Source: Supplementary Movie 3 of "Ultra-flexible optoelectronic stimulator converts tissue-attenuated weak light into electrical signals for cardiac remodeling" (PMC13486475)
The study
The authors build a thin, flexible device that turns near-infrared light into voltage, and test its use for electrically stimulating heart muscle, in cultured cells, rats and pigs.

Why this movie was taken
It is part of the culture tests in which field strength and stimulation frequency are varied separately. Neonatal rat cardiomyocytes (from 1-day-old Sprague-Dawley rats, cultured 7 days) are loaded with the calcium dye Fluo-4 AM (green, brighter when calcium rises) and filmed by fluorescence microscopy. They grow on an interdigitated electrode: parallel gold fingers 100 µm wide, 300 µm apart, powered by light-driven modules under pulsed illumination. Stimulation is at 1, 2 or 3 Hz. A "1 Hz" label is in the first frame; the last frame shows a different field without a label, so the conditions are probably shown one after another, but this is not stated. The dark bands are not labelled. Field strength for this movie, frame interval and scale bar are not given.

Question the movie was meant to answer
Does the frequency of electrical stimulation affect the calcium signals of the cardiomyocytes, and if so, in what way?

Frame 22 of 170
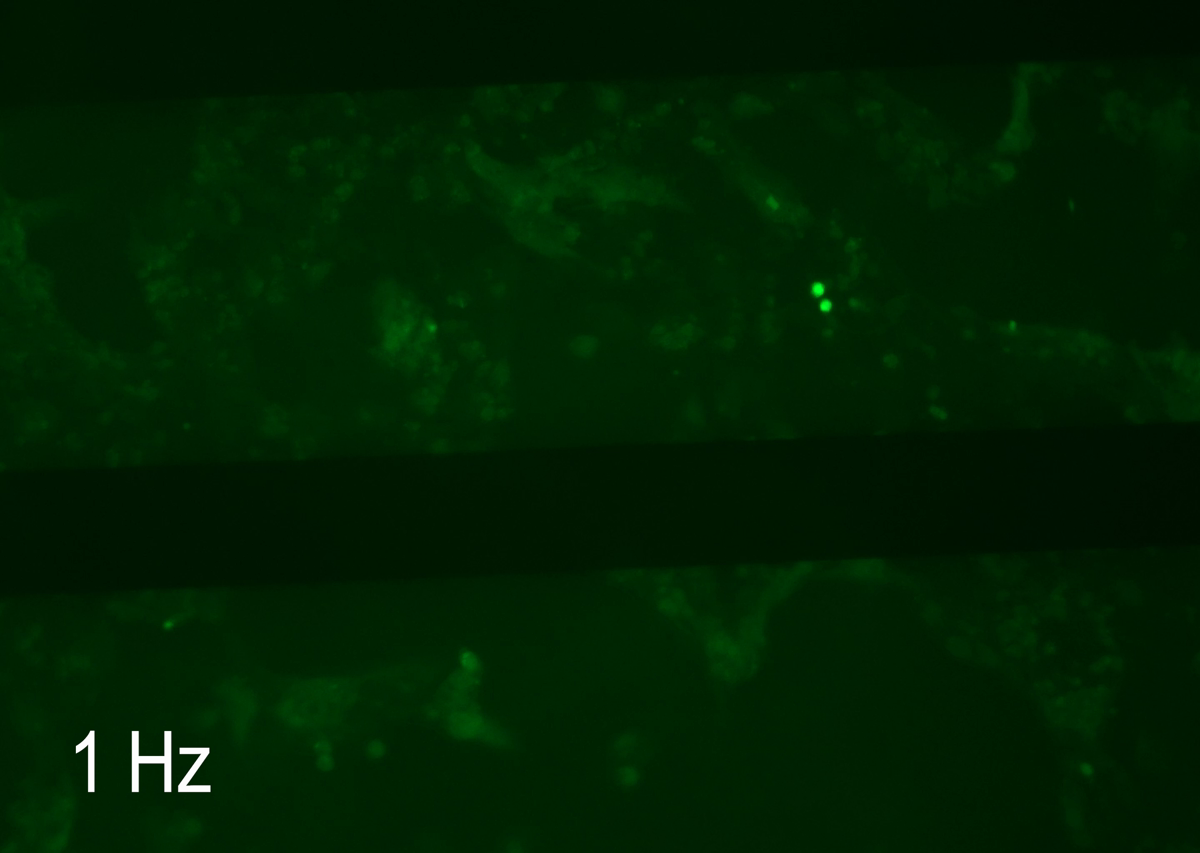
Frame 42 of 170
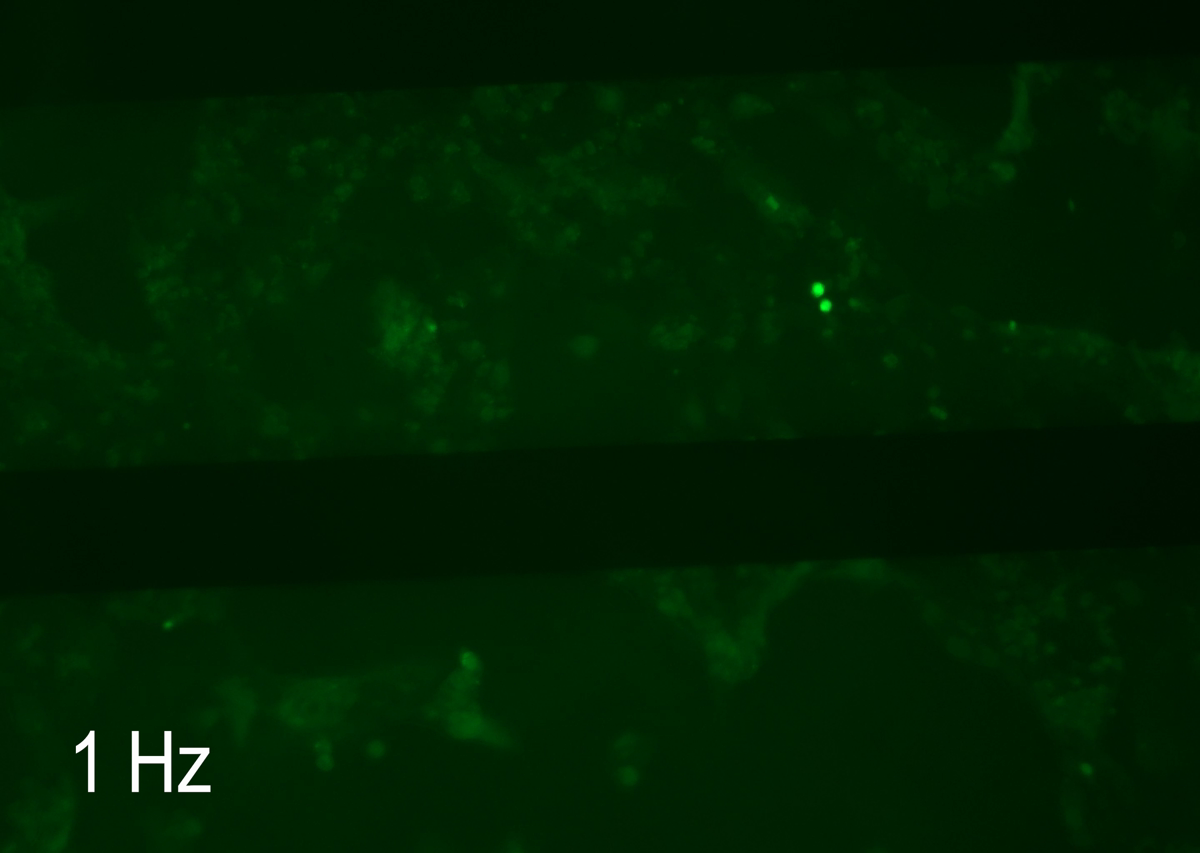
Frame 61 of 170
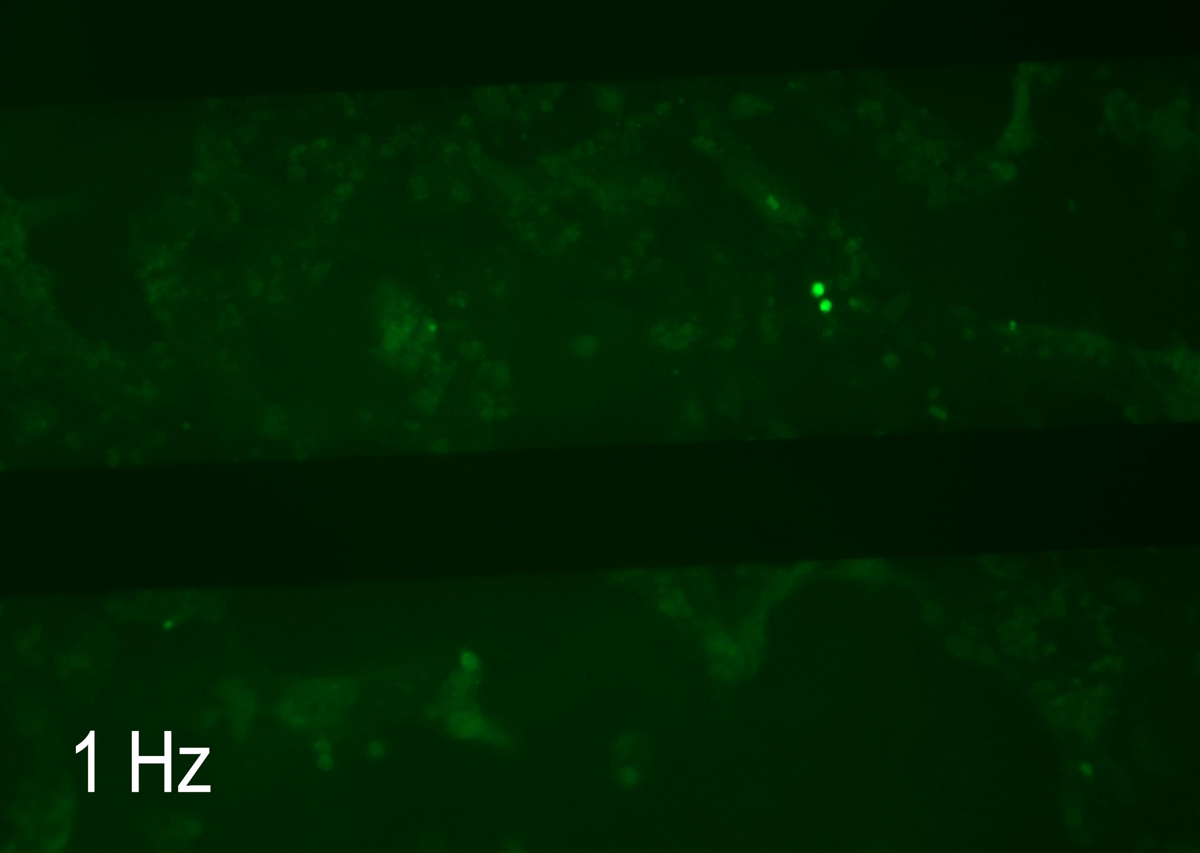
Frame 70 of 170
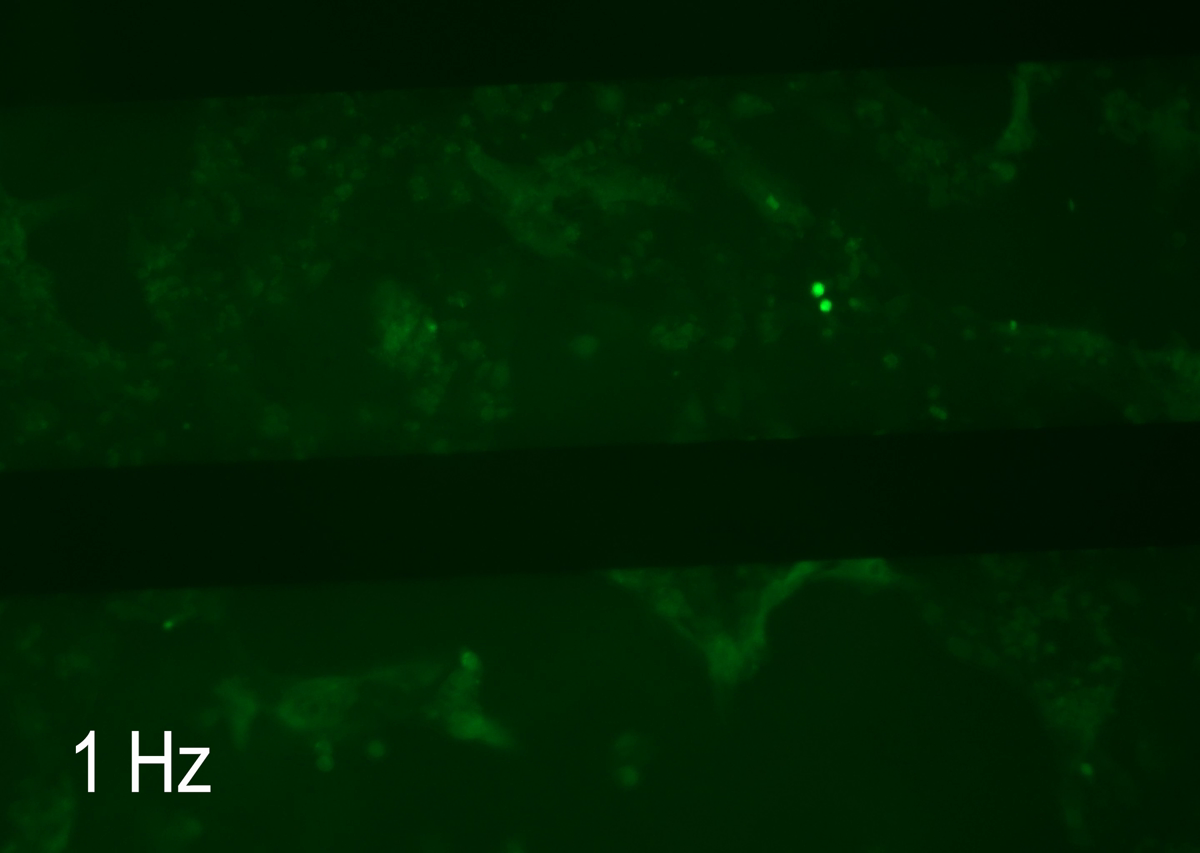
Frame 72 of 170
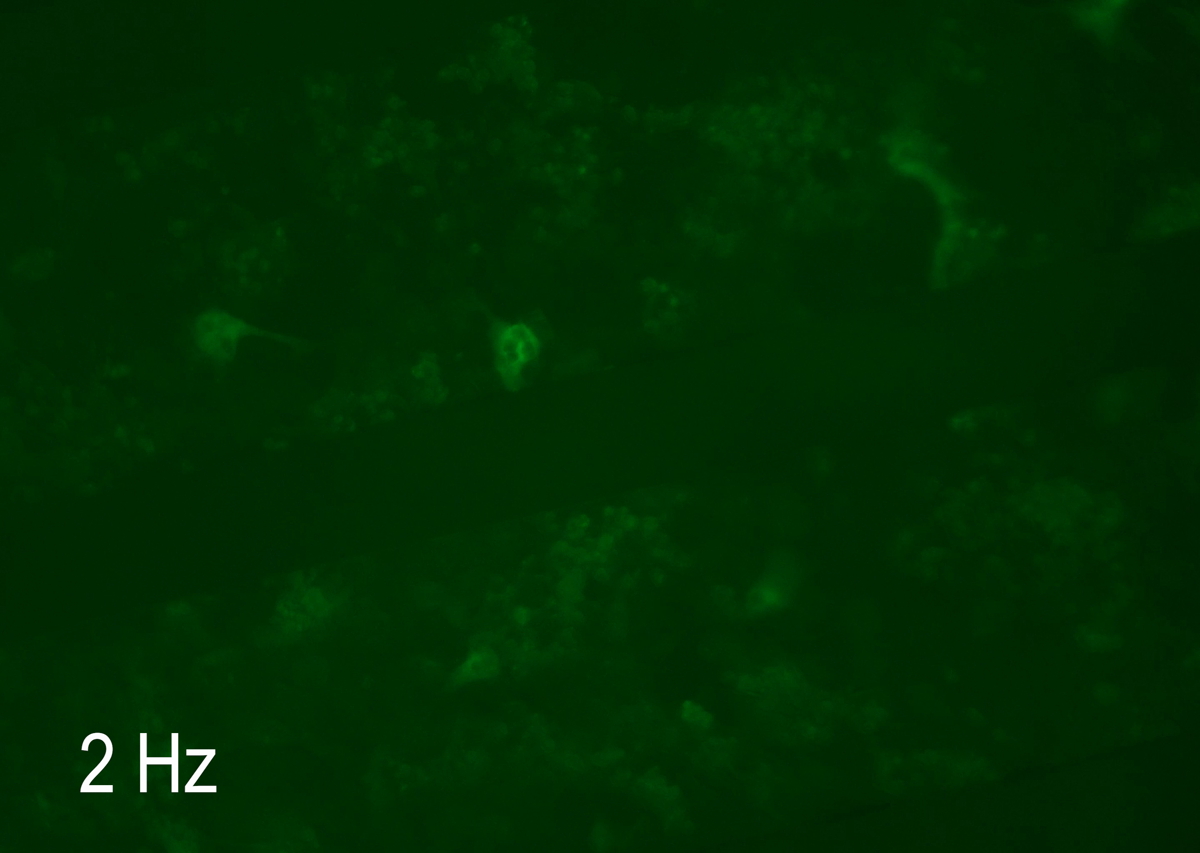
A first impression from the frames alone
Beat spacing fits 2 and 3 Hz on one clock, but the 1 Hz cells beat too fast. Seen: spacings are about 7.8, 6.2 and 4.2 frames, and the three clips are almost equally long (50, 50 and 49 frames). Inference: if the clips share one frame interval, the 2 and 3 Hz spacings agree on about 80 ms per frame. The 1 Hz strand would then beat at about 1.6 Hz and no measured cell at 1 Hz. Known: pacing normally takes over only when faster than the intrinsic rhythm. The movie may therefore show overdrive at 2 and 3 Hz and no capture at 1 Hz. The rate would then not be proportional to the stimulus at the low end.

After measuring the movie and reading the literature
Heart cells sped up but missed pacing rates
Heart cells in the clips labelled with faster electrical pulses showed faster calcium beats, but on the paper's own time axis the main cells beat about 0.64, 0.80 and 1.18 times per second in the 1, 2 and 3 Hz clips, so the suggested match at 2 and 3 Hz depends on a guessed clock that the paper's figure contradicts.

Neonatal heart cells beat on their own, so the test of pacing is whether each pulse brings one beat. The tests that would settle it here, a pulse log, camera times and an unpaced recording of the same field, cannot be run. The first reader measured spacings of 7.8, 6.2 and 4.2 frames and, inferring 80 ms per frame, proposed capture at 2 and 3 Hz and too-fast beating at 1 Hz.

The spacings are right. The clock is not supported. The movie is labelled twice real speed and shows every image twice, leaving 25 images per clip. Fig. S14 plots the same experiment over 10 s with about 7.3, 8.7 and 11.7 peaks; I count 7, 8 and 11 in the main cells. That means about 200 ms per frame and main rates of 0.64, 0.80 and 1.18 Hz.

On this clock, 0 of 30 regions in each clip peak where the labelled frequency should appear, even after allowing for slow sampling. The same test finds 20 of 20 in Movie 1 under low light, 15 of 20 under high light and 0 of 20 unlit. Neighbouring regions are not independent cells. Separate groups in the 1 Hz clip run at 0.64, 0.60 and 0.28 Hz.

One figure complicates the labels. Fig. 2h shows "1, 2 and 3 Hz" square waves that complete only 0.5, 1 and 1.5 full cycles per second. Whether the cells received that drive is unknown. Locking to those cycles is also nearly absent (0, 1 and 0 of 30 regions), but the main 1 Hz cells would then be faster than the drive, as the reader suspected, and not slower.

Evidence against my reading must be stated. The 80 ms clock fits both the 2 and 3 Hz clips closely (80.0 and 78.7 ms) and would turn the half-rate group at 3 Hz into simple 2:1 block. Calcium decay times do not separate the clocks. My clock rests mainly on the authors' axis. I put absence of one-to-one capture at about 72% and the reader's clock at about 17%.

Rate rises with the label, as the paper says, but one field per frequency, without its own baseline, cannot separate stimulation from field differences. Synchrony is no help: Movie 2 cells are synchronous at zero field.

The paper plots these rates without remarking on missing capture. Overriding of slow pacing by native beating is already published (PMC4735644). What remains is a caution about reading Movie 3 as pacing.

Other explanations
1. Reader's 80 ms clock, with capture at 2 and 3 Hz and faster native beating at 1 Hz: about 17%. For: it needs 80.0 and 78.7 ms for the 2 and 3 Hz clips, a close match; the half-rate group at 3 Hz (0.595 vs 1.18 Hz) would be ordinary 2:1 block; the 1 Hz clip's decay time is compatible. Against: the axis and counts of Fig. S14 would be wrong 2.5-fold, although Movie 2 on its 0.2 s clock matches Fig. S13 in 3 of 4 clips. Both figures come from the same authors, so a shared error is not excluded.
2. 1 Hz clip played at a different speed: about 4%. Needs 128 ms per frame; against it, cells in that clip have several rates (0.64, 0.60, 0.28 Hz) and the panels share a 10 s axis.
3. True 2 or 3 Hz capture folded by slow sampling: about 3%. Would appear near 0.5 Hz. Counter-measurement: the slow 3 Hz group has raised power near 0.5 Hz (0.13-0.24 within 0.04 Hz; 0.45-0.49 within 0.06 Hz), but its fitted range 0.58-0.61 Hz excludes 0.50.
4. Locking to full cycles of the Fig. 2h drive: about 3% (counts above).
Synchrony does not show pacing: Movie 2 at 0 V/cm is already synchronous (median correlation 0.97) against 0.66-0.71 in Movie 3.

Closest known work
Nearest: PMC13486475 (source, opened) plots the same rates in Fig. S14d; what it leaves unsaid is that they differ from the labelled pulse rate. That is a reading of its data, not a new result.
PMC4735644 (Eng 2016, passages opened): stem-cell-derived human heart tissue fully captured 1 and 2 Hz but only partly 0.5 Hz because native beating was faster. This is the reader's mechanism, already published; here no clip shows capture.
PMC5797104 (Cohen and Safran 2018, passages opened): theory with spontaneous, bursting and entrained regimes; a weak drive leaves cells unentrained. Mechanical drive.
PMC4452796 (passages opened): spontaneous neonatal rat monolayers recorded at 125 frames per second; the passages read give no pacing comparison.
Other hits were seen as titles and openings only; none of those described this result.

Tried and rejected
80 ms clock: not supported, not fully excluded. Aliased 2 or 3 Hz capture: contradicted by the synthetic test and counts. Full-cycle locking to Fig. 2h drive: 0, 1 and 0 of 30. Decay time as a clock test: inconclusive, and dropped as support. Synchrony as proof of pacing: fails, since Movie 2 at 0 V/cm is synchronous. Noise: signals are strong, but five of 30 weaker regions in the 2 Hz clip gave 0.15-0.16 or 1.25 Hz, likely drift or noise. Movie 1 HPL is a poorer control than LPL: 15 of 20, with three regions at 0.48-0.50 Hz, and low synchrony (median correlation 0.22). First per-region script failed, corrected in a check.

